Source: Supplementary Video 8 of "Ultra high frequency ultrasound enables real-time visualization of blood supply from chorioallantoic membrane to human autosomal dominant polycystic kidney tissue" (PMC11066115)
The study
The authors graft pieces of human kidney containing microcysts, from patients with autosomal dominant polycystic kidney disease, onto the chorioallantoic membrane (CAM) of living fertilized chicken eggs, and image them with ultra high frequency ultrasound to study how the graft is supplied.

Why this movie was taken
It is the day 7 recording in a daily series after grafting. Imaging is B-mode at 71 MHz, resolution about 30 µm, without contrast agent or Doppler; saline covers the CAM. Moving speckle is used as the sign of blood flow (chick red cells are nucleated). Left: ultrasound clip. Right: "virtual angiography", the running average of absolute differences between successive frames inside the green box, so that anything that moves becomes bright; this includes embryo or tissue motion. Later, annotations drawn by the authors appear: cyan lines, microvessels; red areas, larger CAM vessels. The scale at the right edge is depth in mm. Original clips last 6 s; the movie's playback timing is not stated.

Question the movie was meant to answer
Is blood flow detectable in and beneath the graft at day 7, and where?

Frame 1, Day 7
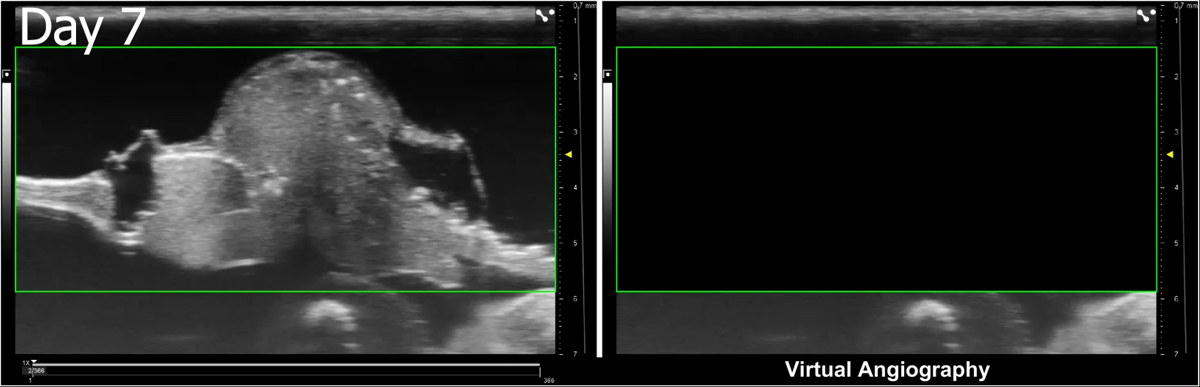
The system is a piece of human polycystic kidney living on a chick's breathing organ. The CAM, formed by fusion of chorion and allantois, carries embryonic blood through a dense capillary bed for gas exchange, fed and drained by larger vessels in its stroma. The graft was cut off from its own circulation, so it must at first live by diffusion, which generally supports only a few hundred micrometres of tissue. Longer survival needs chick vessels to grow in or join surviving human ones. The recording tests whether blood, seen as moving speckle from nucleated red cells, reaches the graft by day 7 and by which route.

At day 7 the graft persists as a dome a few millimetres thick, too thick for diffusion alone to serve its core. The CAM runs in as a thin sheet and joins echogenic, much thicker tissue at the graft's flanks, probably membrane that has swollen or remodelled around it. Echo-free pockets on both sides hold fluid, but whether they are cysts or spaces under raised membrane is unclear. Bright specks within the graft show heterogeneous tissue, not flow. Perfusion cannot yet be judged: the motion map is blank because frame differences have not accumulated.

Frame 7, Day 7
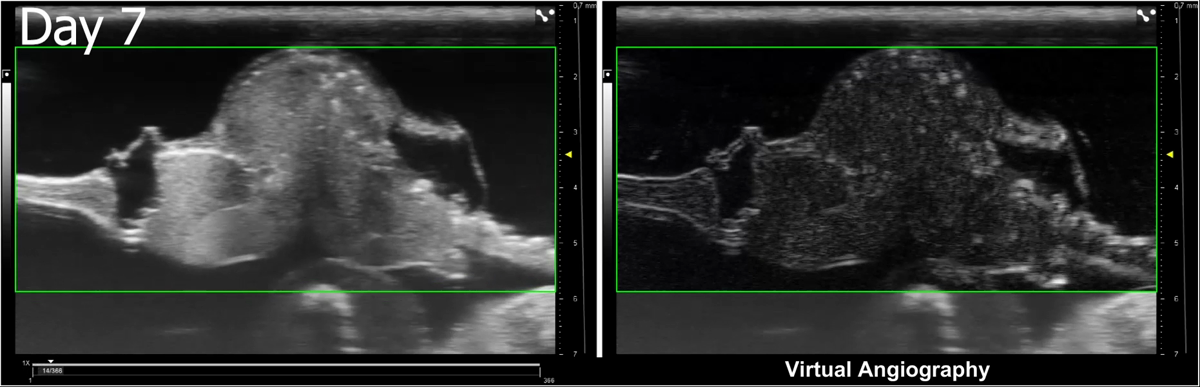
The chick is moving its membrane and the graft with it, so this first motion signal mostly reports bulk displacement rather than perfusion. The map traces the graft surface, the bright specks inside it and both faces of the CAM, strongest along the membrane and tissue on the flank facing the embryo's bright echoes. Those echoes change shape beneath the graft at the same time, so embryo movement is the probable driver, perhaps with amnion contraction. If the counter spans the 6 s clip, this took about 0.2 s, too fast for growth or remodelling.

One early feature differs: deep in the thickened tissue on the opposite flank, a diffuse patch of changing speckle appeared before the outlines strengthened, then was lost among them. It could be blood in a larger CAM vessel, but is unproven. The fluid pockets stay dark inside moving walls, arguing against flowing blood there. No vessel-like track is yet evident within the graft.

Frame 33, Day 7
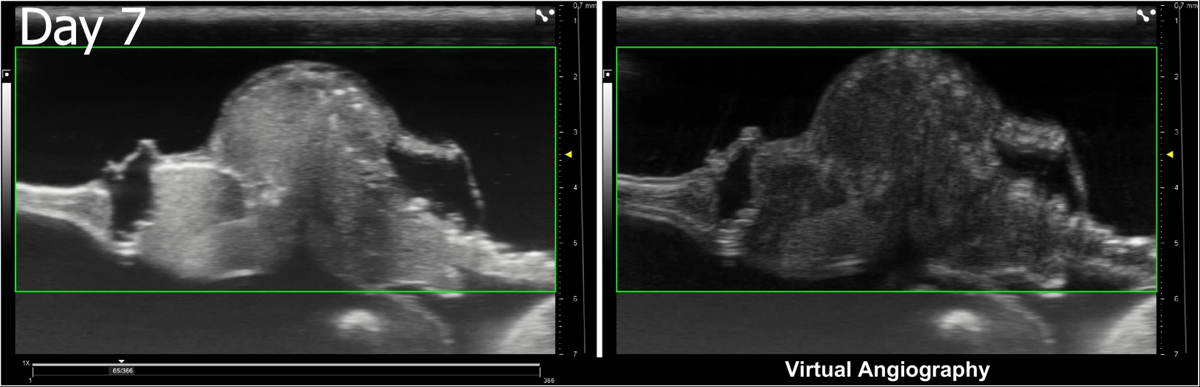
Chick blood is probably flowing in large CAM vessels beneath the graft. While the membrane lay almost still, the suspected deep patch in the thickened flank re-emerged as a broad area of changing speckle, bounded above by a curved wall-like echo and matching a less echogenic region in the tissue. A smaller rounded patch appeared beside it, under the graft's middle. Shifting tissue should mainly brighten edges, so signal filling an interior while its surroundings faded better fits nucleated red cells streaming through a lumen. This strengthens the earlier suspicion, although speckle noise is not fully excluded.

The embryo then moved again: its echoes flattened and sank, and the CAM and graft were drawn down about 0.2 mm. If the counter spans 6 s, roughly half a second of quiet preceded this shift. The renewed outlines on both flanks and streaks in the core therefore report displacement. The dome itself still shows no distinct vessel track, so supply is apparent beneath the graft but not yet within it.

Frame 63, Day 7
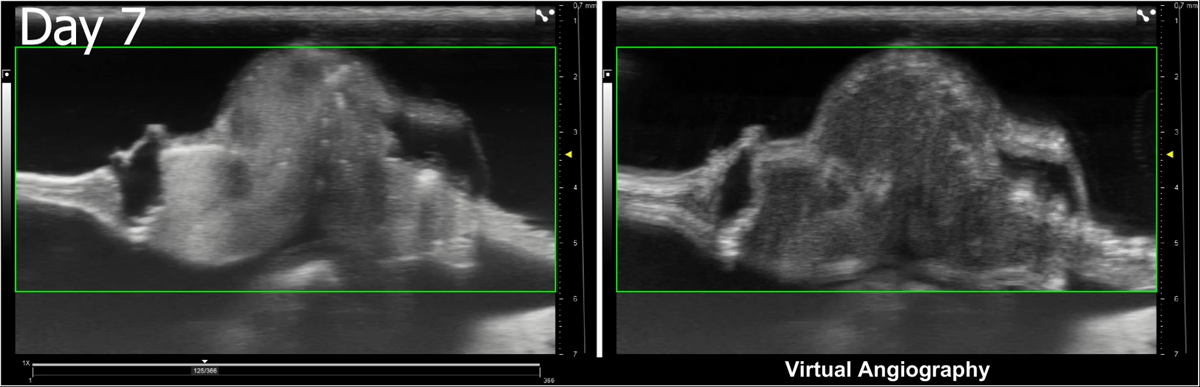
The CAM and graft were pushed up in two steps, so the new motion signal is mostly mechanical. For about two-thirds of the interval (roughly 0.65 s if the counter spans 6 s), the embryo's echoes, graft and membrane barely moved. The CAM and flank on the side away from the embryo then started to rise, and within about 0.05 s the embryo's echo swept sideways by about 2 mm beneath the graft. The far CAM rose about 0.4 mm and the embryo-side flank about 0.2 mm, and both eased back. A second push then drove the dome up to about 0.4 mm above rest and the embryo-side flank about 0.5 mm, still rising as the interval ends. Because the far CAM moved no later than the visible embryo, the embryo is the probable driver but its push is not seen to come first; a part outside the plane, or amnion contraction, could have started it.

The graft also appears to have shifted through the imaging plane: its specks and the curved echo in the flank faded, while rounded, less echogenic spots appeared in the flank and near the summit. These could be vessels or microcysts in cross-section. The averaged map still carried earlier displacement. Flow beneath the graft remains probable, and flow within it unproven.

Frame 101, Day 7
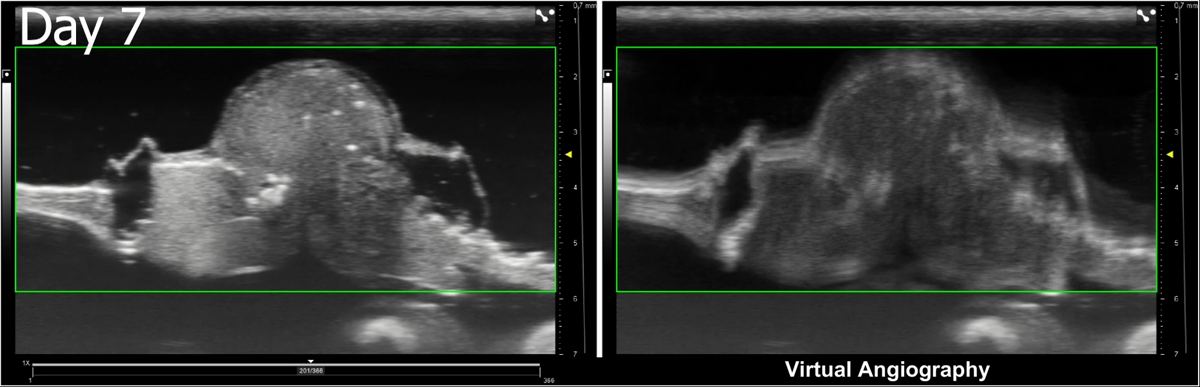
The CAM and graft first rose further and then sank back as the push eased, probably by elastic recoil and their own weight. If the counter spans 6 s, the rise went on for about 0.1 s, carrying the dome to roughly 0.65 mm and the embryo-side flank to about 0.8 mm above rest. Most of that height was then lost within about 0.3 s, while the embryo's echo beneath the graft retreated deeper. The core specks and the echoes in the opposite flank then reappeared, and the rounded spots faded, so the graft probably returned to its earlier imaging plane rather than changing structure.

For the next 0.8 s or so the graft moved little: the tissue dipped and recovered by about 0.1 to 0.15 mm as the embryo's echo sank and rose, so the embryo's slower movements reach the CAM only weakly. Thin sheet-like echoes, perhaps amnion, kept shifting below it. Specks inside the fluid pocket on the embryo's side barely drifted, further evidence against circulating blood there. The motion map dimmed as still frames diluted the earlier displacement, and no vessel track yet stood out in the dome; graft perfusion remains unproven.

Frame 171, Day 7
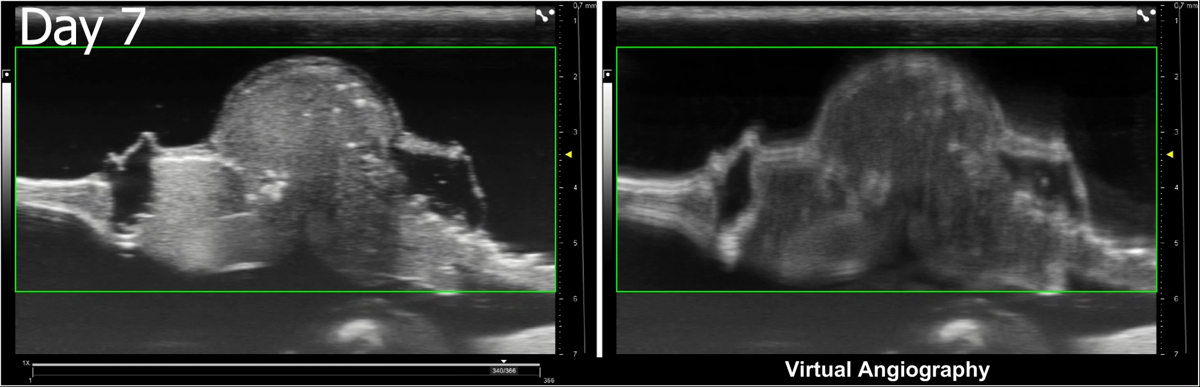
Chick blood is very probably streaming through large CAM vessels beneath the graft, and this is the longest quiet spell in which to judge it. If the counter spans 6 s, the dome and membrane drifted by no more than about 0.15 mm over 2.3 s. As old displacement outlines dimmed in the motion map, the two deep patches stood out again: a broad one under the curved echo in the thickened flank away from the embryo, and a smaller rounded one under the graft's middle. Even after small tissue shifts are allowed for, speckle in both patches changes from frame to frame (correlation about 0.7, against about 0.95 in neighbouring tissue). The broad patch is about as echogenic as the dome, so noise in a dim region does not explain it; moving red cells do, and blood merely pooled there would keep its speckle.

The embryo did not rest: its echoes kept changing shape, yet the graft barely responded, so the two were only weakly coupled. The fluid pockets stayed dark inside, with their specks nearly fixed.

Over roughly its lowest 1 mm, a faint thin streak climbs from above the small rounded patch into the dome's core, and speckle changes more there (correlation about 0.7 to 0.85) than in equally echogenic tissue (about 0.86 to 0.91). It could be a small vessel feeding the graft. It runs along the beam beside a dark shadow, so flow within the graft is plausible but not proven.

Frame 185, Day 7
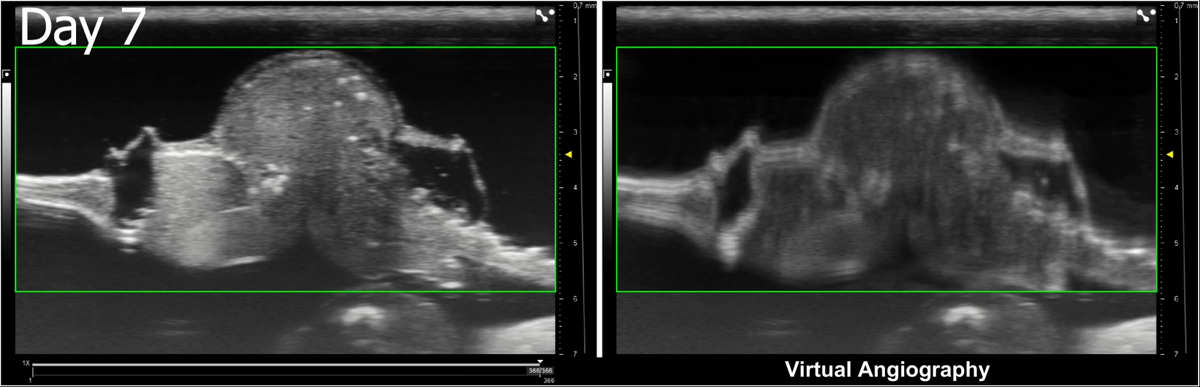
The embryo moved again as the clip ended, pushing the CAM on its side upward and breaking the quiet spell. The graft stayed almost still at first. Then, within roughly 0.1 s if the counter spans 6 s, the embryo's echo rose about 0.5 mm, the tissue above it about 0.2 mm, the dome's summit about 0.15 mm and the opposite flank about 0.1 mm. The embryo's echo then sank by about 0.15 mm; the flank above it lost nearly half its lift and the dome about a third, while the opposite flank stayed raised. So fast a lift that weakens with distance fits a push transmitted through soft tissue, probably a twitch of the embryo.

As in the earlier lift, a rounded, less echogenic spot became clearer in the opposite flank. Its return suggests a fixed structure, such as a vessel or microcyst, brought into the imaging plane by displacement.

The averaged motion map hardly responded to this brief push. The deep patches beneath the graft persist, so blood flow there remains very probable. The fluid pockets stay dark inside. The faint streak in the core is unchanged, so perfusion of the dome remains plausible but unproven.

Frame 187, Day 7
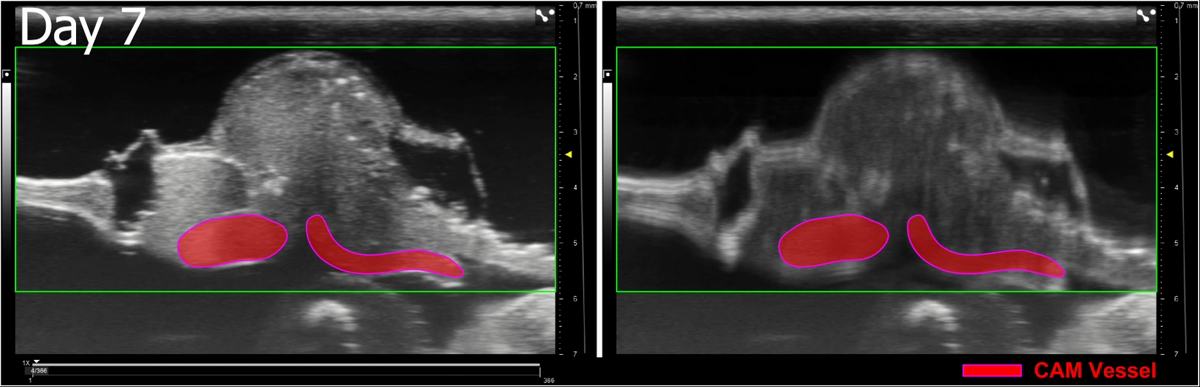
The authors place two large CAM vessels directly beneath the graft, so chick blood would run along its base while the dome itself carries no marked vessel yet. The broader vessel, about 2 by 0.9 mm in this section, matches the deep patch of changing speckle under the curved echo. So large a profile suggests a vessel cut obliquely or lengthwise, possibly widened by remodelling. The second, roughly 0.4 mm thick, curves from under the graft's middle along the underside of the embryo-side flank. What I called a small rounded patch is therefore probably one part of this longer vessel.

The outlines are the authors' reading, not new flow evidence. They agree with the motion at rest for the broad vessel and the near half of the long one; along its far half, under the embryo-side flank, speckle changed no more than in solid tissue, so flow there is not shown. Artery and vein cannot be told apart without flow direction. Such vessels could supply smaller branches entering the graft, though none is shown here.

The embryo's apparent jump is only the clip restarting, and the graft barely moves over these first frames.

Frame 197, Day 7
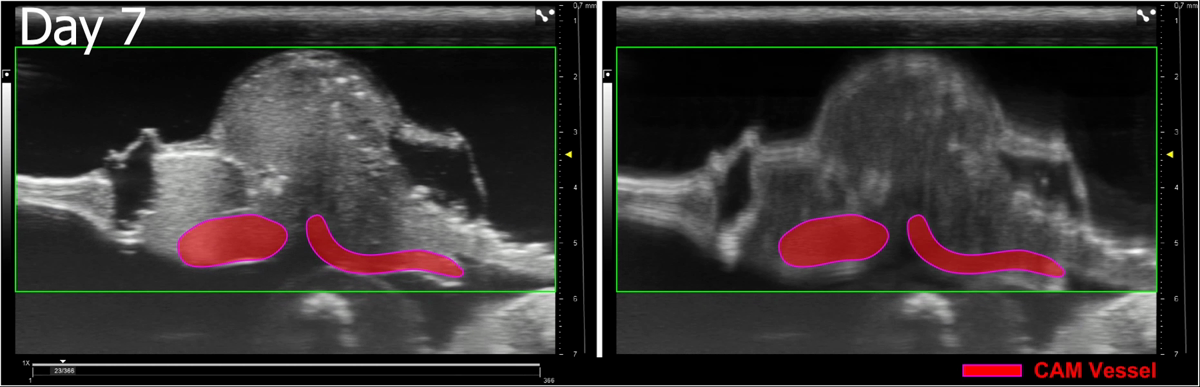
The embryo briefly nudges the CAM and graft, which spring back with little lasting change. If the counter spans 6 s, tissue on the embryo-side flank rose about 0.15 mm in roughly 0.15 s and settled nearly to its starting level in about the same time. The lift was weaker at the dome's summit and over the opposite CAM. As it peaked, the embryo's rounded echo flattened and thin sheet-like echoes, perhaps amnion, came up beneath the flank. Quick recoil fits elastic tissue under a passing push. Because the clip has restarted, this is the early displacement seen again, not an independent twitch.

The long CAM vessel presumably moved with its flank, since echoes at its lower edge rose into the authors' fixed outline. The outline therefore marks the vessel's position only approximately. The motion map is now a still picture of the first pass's final average, so it cannot report flow or movement here, and no microvessels are marked in the dome yet.

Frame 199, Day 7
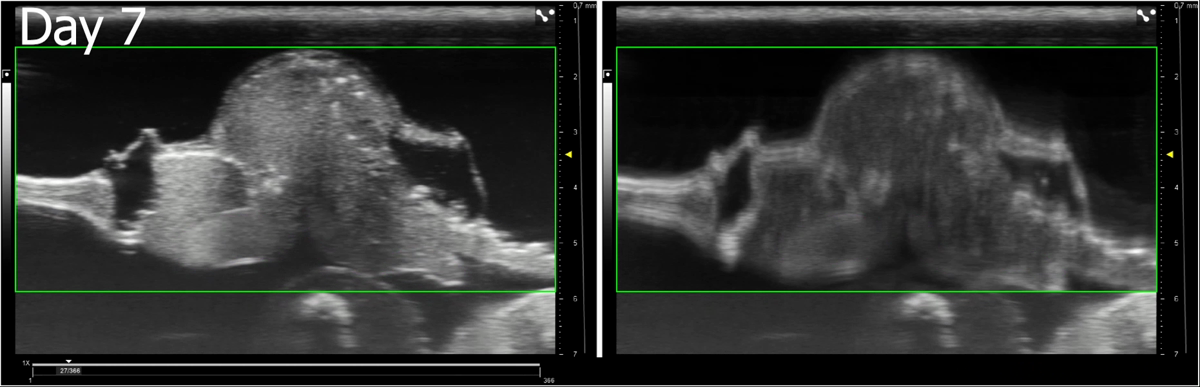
The embryo and graft are essentially at rest, and the only real change is that the authors' outlines have been lifted. If the counter spans 6 s, under 0.1 s passed, so this exposes the CAM vessels' anatomy rather than any new response.

The broader vessel now shows a curved upper wall and a bright lower echo around a fine, moderately echogenic interior; in the motion map, held still at the first pass's final average, diffuse signal fills it. Blood packed with nucleated red cells can scatter strongly at 71 MHz, so a lumen need not look black, whereas the fluid pockets do, as expected if they lack circulating cells.

The long vessel is less certain: its rounded end under the graft's middle is faintly visible, but its course along the flank blends into residual tissue motion. A dark wedge separates the two vessels in both views; it is probably fluid beneath the CAM, or partly shadow from the graft. No vessel track yet rises clearly from either into the dome.

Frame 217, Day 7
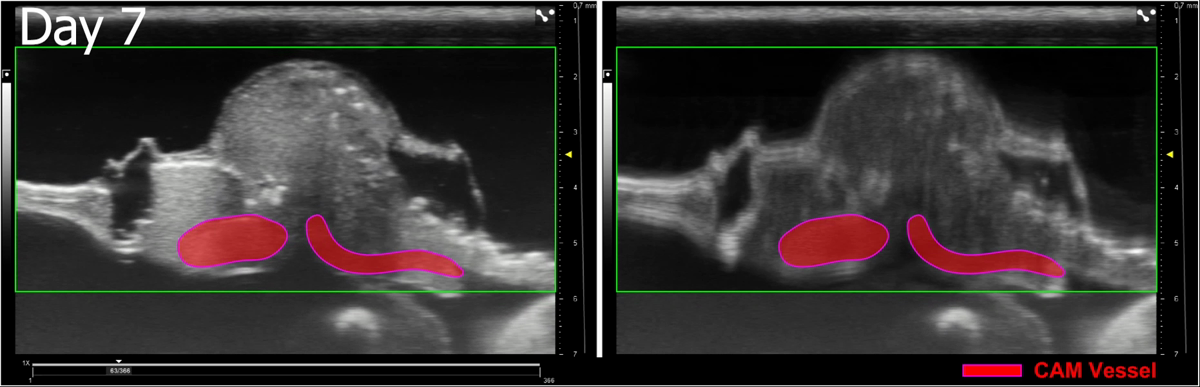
The whole assembly of CAM and graft sank deeper as the embryo's echo shifted, ending a short rest. If the counter spans 6 s, the tissue lay nearly still for about 0.4 s. During that rest, speckle within the broad CAM vessel and the rounded end of the longer one kept changing far more than in the tissue beside them, as expected of moving red cells. The motion map itself is frozen at the first pass's final average and says nothing about this moment.

The CAM on the side away from the embryo dropped first, by about 0.2 mm within 0.1 s, just as the embryo's echoes began to shift; the dome sank with it. The embryo's central echo then flattened, slid sideways and sank roughly 0.25 mm. The embryo-side flank followed about 0.1 s after the far CAM, falling about 0.2 mm, while the far CAM briefly rebounded. The graft's core specks rearranged briefly, suggesting a small slide through the imaging plane. A pull travelling from the far side fits tension along the CAM or amnion, with embryo movement its probable source. This repeats the early downward shift noted in the first pass, so it is not independent evidence.

The long vessel presumably sank with its flank, leaving the authors' restored outline slightly too shallow. No microvessel is yet marked in the dome.

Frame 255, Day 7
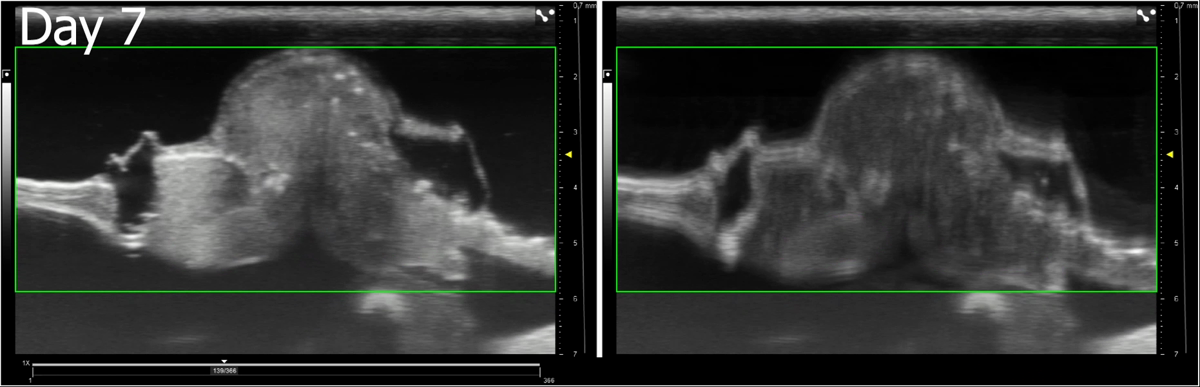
The dome, CAM and probably the vessels were lifted in two steps and then began to recoil. If the counter spans 6 s, everything lay nearly still for about 0.6 s. The far CAM and flank then started upward almost together with a sideways sweep of the embryo's echo, rising by up to 0.4 mm while the embryo-side flank rose only about 0.2 mm and eased back. The larger second push followed at once: over about 0.2 s the embryo-side flank climbed to about 0.8 mm above rest and the dome to about 0.65 mm, with the embryo's echo close beneath. More than half of this was lost within a further 0.15 s or so as the embryo's echo retreated. The embryo probably drives both steps, though its visible part does not move first.

At the peak, most of the long vessel's fixed outline lay below the flank, so it no longer marked the vessel. A rounded, less echogenic area in the opposite flank reappeared with the lift, again suggesting a fixed vessel or microcyst.

With outlines removed, diffuse signal still fills the broad CAM vessel, but the motion map is a still picture carried over from the first pass, so it neither confirms flow nor records this lift. No clear vessel track separates out within the dome.

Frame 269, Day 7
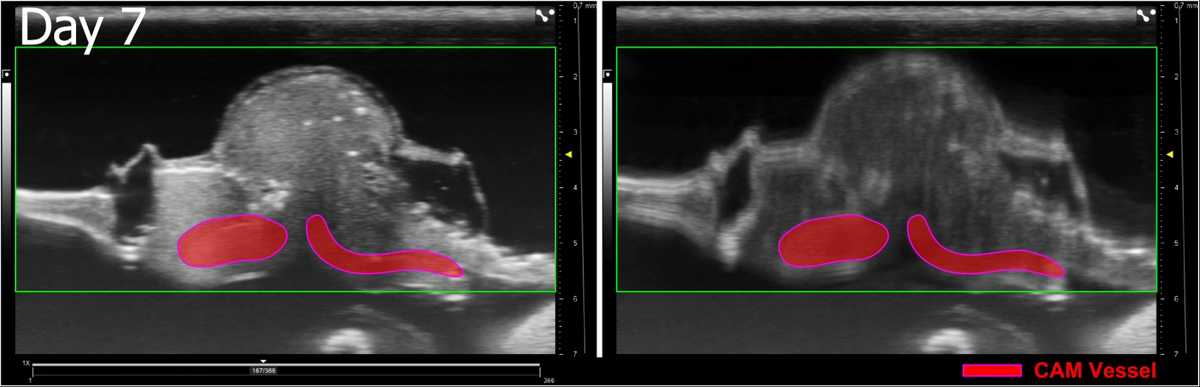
The CAM and graft recoil to rest after the embryo's push, again as elastic, weighted tissue would. If the counter spans 6 s, most of the fall took about 0.15 s: the dome's summit sank roughly 0.3 mm and the embryo-side flank and membrane 0.3 to 0.4 mm, while the opposite CAM moved less. The graft then settled by only about another 0.1 mm over 0.3 s, although the embryo's echo kept retreating to about 0.7 mm below its starting depth. Contact force probably ended before the embryo stopped moving.

The core's bright specks sharpened and the rounded, less echogenic area in the opposite flank faded, so the graft likely slid back into its earlier imaging plane. This is the first-pass recoil replayed, not independent evidence.

At rest, the long CAM vessel's restored outline again lies within the flank's base, suggesting it was drawn for this position. The motion map is still the stored first-pass average and cannot respond, and no microvessel is marked in the dome.

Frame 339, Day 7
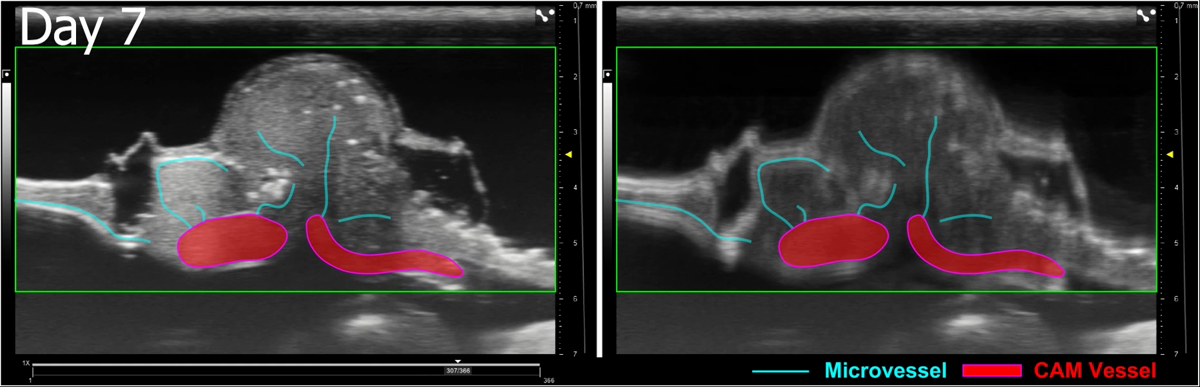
Chick blood probably enters the graft itself: the authors now mark microvessels rising from the CAM vessels into the dome. One climbs about 1.8 mm from the rounded end of the long vessel, ending about 1 mm below the summit. Branches from the broad vessel loop through the thickened flank and reach the bright specks at the graft's base. Isolated segments probably continue outside the imaging plane, and another line runs within the CAM. Such branches would shorten diffusion distances in the core, but ingrowing chick vessels and reconnected human ones cannot be distinguished.

The long line has some independent support. A faint thin streak follows it in the motion map stored from the first pass, and over its lower 1 mm or so the graft's speckle changes more between frames at rest (correlation about 0.7 to 0.85) than in equally echogenic tissue (about 0.86 to 0.91), in continuity with the long vessel. Its upper third shows no such difference. The line also follows the beam and a brightness boundary, where shadow could mimic a vessel. The flank loop, the upper oblique segment and the line in the CAM show no extra speckle change here, although slow or narrow flow could escape detection.

If the counter spans 6 s, the graft stayed nearly still for 2.3 s while the embryo's echoes shifted, replaying the first-pass quiet spell.

